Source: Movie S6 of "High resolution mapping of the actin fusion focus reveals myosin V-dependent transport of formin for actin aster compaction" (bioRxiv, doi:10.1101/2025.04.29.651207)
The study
The authors map proteins at the site where mating Schizosaccharomyces pombe cells fuse, and examine how the formin Fus1 (an actin filament assembly protein), myosin V motors and actin are organised there.

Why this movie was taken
Fus1 is normally made only during mating. Here a chimera is filmed in vegetative (mitotically growing) cells: Fus1 with its disordered region replaced by a FUS low-complexity region carrying 27 extra arginines, tagged with sfGFP. It clusters Fus1 outside its usual context. Cells also express LifeAct-mCherry, which labels actin, including actin cables. Magenta is presumably LifeAct-mCherry and green, where visible, the Fus1 chimera; the caption does not give the colours. No drug treatment is mentioned. Single merged view, spinning disk microscope, one frame every 500 ms, 7 frames (about 3 s in total). The arrowhead was added by the authors to mark a Fus1 dot. Scale bar 2 µm.

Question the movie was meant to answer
Where are Fus1 dots relative to the actin signal, and does their position change over time or not?

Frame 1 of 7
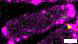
This vegetative fission yeast cell is probably in interphase and growing at both ends, since LifeAct-labelled actin is concentrated at its two poles, with smaller spots along the cortex. In fission yeast, such spots are typically Arp2/3-built endocytic patches that cluster where the cell grows. The second actin system is made of cables, bundles of formin-assembled filaments along which myosin V carries cargo toward the tips. A faint curved strand running along one long side is probably such a cable.

Mitotic cells normally assemble cables with the formin For3. Fus1 is normally reserved for mating, when it gathers at the contact site and nucleates the filaments of the fusion focus. Here the chimera's substituted low-complexity region clusters Fus1 without that setting. The experiment asks whether these clusters associate with actin and whether they stay put or move. Anchored clusters should hold position, whereas clusters carried by myosin V or moving with the filaments they assemble should shift along a cable.

At this moment a small spot near the more patch-rich pole, between the polar actin and a more interior actin cluster, is the likely Fus1 dot. It is modest in brightness but is the strongest Fus1 signal in the cell, well above the cytoplasm, and the authors' arrowhead points toward it. One frame cannot show motion.

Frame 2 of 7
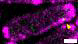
The actin near the patch-rich pole now reads as a cable. The curved strand along one long side continues through the interior cluster toward that pole, so at least part of that cluster probably belongs to the cable rather than being a separate group of patches. Roughly 1 µm of gap filled in 0.5 s, faster than the few tenths of a µm per second typical of formin-driven elongation in yeast. An existing bundle therefore probably swung or drifted into focus.

The candidate Fus1 dot is clearer, and the arrowhead points toward it, which strengthens its identification. It now overlaps LifeAct at the pole-proximal end of the bright strand, about 0.3 µm from its previous position beside this actin. That fits a Fus1 cluster associated with a cable, either assembling its filaments or bound to it. One small step at this resolution cannot separate myosin V transport, cable movement and localisation error.

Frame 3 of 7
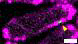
The clustered Fus1 chimera is now moving along the actin cable, away from the nearby pole and toward the cell interior. The dot, brighter against the LifeAct signal, has shifted about 0.7 µm along the strand in 0.5 s, with actin visible on both sides of it, and the authors' arrowhead follows it. This weakens the case for a cluster anchored at the pole.

About 1.4 µm/s is too fast for formin-driven elongation or typical cable flow alone, so motor transport by myosin V is a plausible explanation. Myosin V walks toward barbed ends, which generally face the pole in cables built by For3 at that tip. If it is carrying this cluster, the dot may be on filaments of opposite polarity, perhaps from the other pole or assembled by Fus1 itself. Sliding of the whole bundle remains possible, as the cable's brightness pattern also changes and offers no reliable fixed mark.

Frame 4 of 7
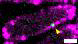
The Fus1 cluster keeps travelling along the cable in the same direction, away from the patch-rich pole. It has moved about 1.2 µm in 0.5 s, roughly 2.4 µm/s, after about 0.7 µm in the previous interval. Two successive steps along one track argue against random diffusion and make localisation error an unlikely cause.

The actin gives a useful comparison: LifeAct-rich stretches on the pole side of the dot, and the strand's brighter interior end, stay near their earlier positions while the dot moves between them. That weakens whole-bundle sliding, though filaments could still slide within the bundle. The cable is not unchanged, however, because LifeAct has thinned to a gap just where the dot was half a second ago.

The speed is far above formin elongation. It is also about twice the roughly 1.2 µm/s at which Myo52, the main fission yeast cargo motor, carries exocyst cargo (PMC3386988), and a little above the 0.5-2 µm/s reported for Myo52 itself (PMC6292696). Motor transport remains plausible, perhaps with the actin track also moving, but no motor is labelled. The cluster is now at its brightest and still lies on LifeAct signal as strong as in the last frame, so its association with the cable continues.

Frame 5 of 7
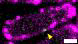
The Fus1 cluster continues its directed run and is now near mid-cell, having covered roughly 1.4 µm in 0.5 s. At nearly 3 µm/s, this is its longest step so far, after about 0.7 and 1.2 µm. That matches the average for vesicles carried by budding yeast myosin V (PMC9671497) but is more than twice the speed of Myo52-carried cargo in fission yeast, so Myo52 walking on a stationary track does not easily explain it.

The dot is dimmer and coincides with its own small LifeAct spot, well above the surrounding cytoplasm and separated by a dim gap from the bright actin behind. A cluster that keeps a short tuft of filaments, perhaps assembled by Fus1 itself, would look like this. A strand along the same side, weak at first, leads from ahead of the dot toward the opposite pole. If this is one continuous track, its filaments may have barbed ends facing that far pole, which would suit myosin V.

The bright stretch behind now lies where the dot was, so actin may also be moving inward behind the cluster. Its apparent shift of about 0.8 µm is smaller than the dot's, arguing against both moving as one rigid unit. Filament sliding, bundle rearrangement or a focus change remains possible.

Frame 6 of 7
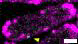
The Fus1 cluster has passed mid-cell and entered the far half of the cell, still on the same side. If this is the same dot, it covered about 2.7 µm in 0.5 s, its longest step yet. It again coincides with a distinct small LifeAct spot and sits at the inner end of the LifeAct strand leading to the opposite pole. This supports a long-range run over actin spanning much of the cell, and suggests that the cluster may carry some filaments of its own.

At over 5 µm/s, this step is more than four times the speed of Myo52-carried cargo (PMC3386988). In the authors' companion movie of the same chimera with labelled Myo52, cluster and motor travel together, but at only about 0.7 µm/s. One motor walking on a stationary cable is therefore too simple here. A bright actin stretch lies about 1.3 µm inward of the one that trailed the dot before, leaving only weak LifeAct there. If this is the same actin, filaments are moving too, and motor walking would add to that motion, though the remaining roughly 1.4 µm would still be fast for Myo52. Filaments grown by Fus1 may be towed behind it, but recoil of a tensed cable or a focus change could also contribute.

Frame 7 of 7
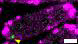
The Fus1 cluster has now almost reached the opposite pole, about 2.4 µm beyond its last position, so it has crossed most of the cell along one side without reversing. This final run toward the pole fits transport toward barbed ends anchored at that tip, probably by myosin V. Whether the cluster docks there is unknown, as the movie ends.

The cluster no longer coincides with a distinct LifeAct spot, and the strand it abutted half a second ago has dropped to near the cytoplasmic level, so cable association is not shown here; the bundle may have disassembled, moved or left focus. The bright mid-cell actin did not follow the cluster and lies slightly back toward the starting pole, which weakens my frame 6 idea that Fus1 was towing that actin.

The step implies nearly 5 µm/s, again about four times the speed of Myo52-carried cargo. The patches at the starting pole keep their arrangement as well as in earlier intervals, so they give no sign of an abrupt focus jump or skipped time. A frame interval longer than stated throughout the movie cannot be excluded.

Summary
This vegetative fission yeast cell concentrates actin patches at both poles, probably for endocytosis at growing tips, while actin cables run between them. Mitotic cells normally build cables with For3, along which myosin V carries cargo toward barbed ends. The chimera clusters Fus1, a mating formin, in this foreign setting.

At 0 s a small cluster lay near the patch-rich pole; at 0.5 s it was brighter and overlapped a cable. It moved inward along this cable at 1.0-1.5 s, neared mid-cell at 2.0 s, met a strand leading to the other pole at 2.5 s, and almost reached that pole at 3.0 s.

It covered about 8.5 µm without reversing, averaging nearly 3 µm/s at the stated interval. This is too fast for typical formin elongation and too directed for diffusion. Myosin V transport is the likeliest explanation: in the authors' companion movie the same chimera travels together with labelled Myo52 (the main cargo-carrying myosin V). No motor is labelled here, and the average is more than twice the roughly 1.2 µm/s of Myo52-carried cargo (PMC3386988), so moving actin or a longer frame interval could have contributed.

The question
The Fus1 dot lies on or beside actin cables, and its position changes over time. Frames 2-4 show the association best: the dot overlaps the LifeAct strand. In frames 5 and 6 it coincides with its own small LifeAct spot, and in frame 6 it abuts the strand leading to the far pole. In frame 7 no distinct LifeAct marks the dot, so continuous cable contact is inferred. Frames 2-7 show directed movement from one pole region almost to the other.

The movie answers clearly that the dot moves, and partly where it sits relative to actin throughout. It follows one dot in one cell and does not identify what drives it.

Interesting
1. The cluster appears to speed up, from about 0.7 to 2.4-2.7 µm per interval. The same chimera in the companion movie with Myo52 moves at only about 0.7 µm/s. More engaged motors, moving actin or uneven timing could explain this. Confidence in the speeds is low, because the later steps exceed known Myo52 speeds. Filming many dots with verified timestamps, with and without Myo52, would test it.

2. The cluster leaves one pole and heads for the other without reversing. Its track may have barbed ends facing the far pole, possibly through overlapping cables. The direction is clear, the polarity moderately likely. Tracking labelled Myo52 with Fus1, and repeating in cells lacking For3, would show whether both share For3-built tracks.

3. The actin strand behind the cluster becomes discontinuous between frames 4 and 7, leaving bright mid-cell pieces, while the cluster itself carries a LifeAct spot in frames 5 and 6. The passing cluster may remodel or pull the cable and keep filaments of its own, but focus change could produce the gaps. Confidence is low. Fast volumetric imaging, comparing the chimera with a nucleation-dead version, would separate these.

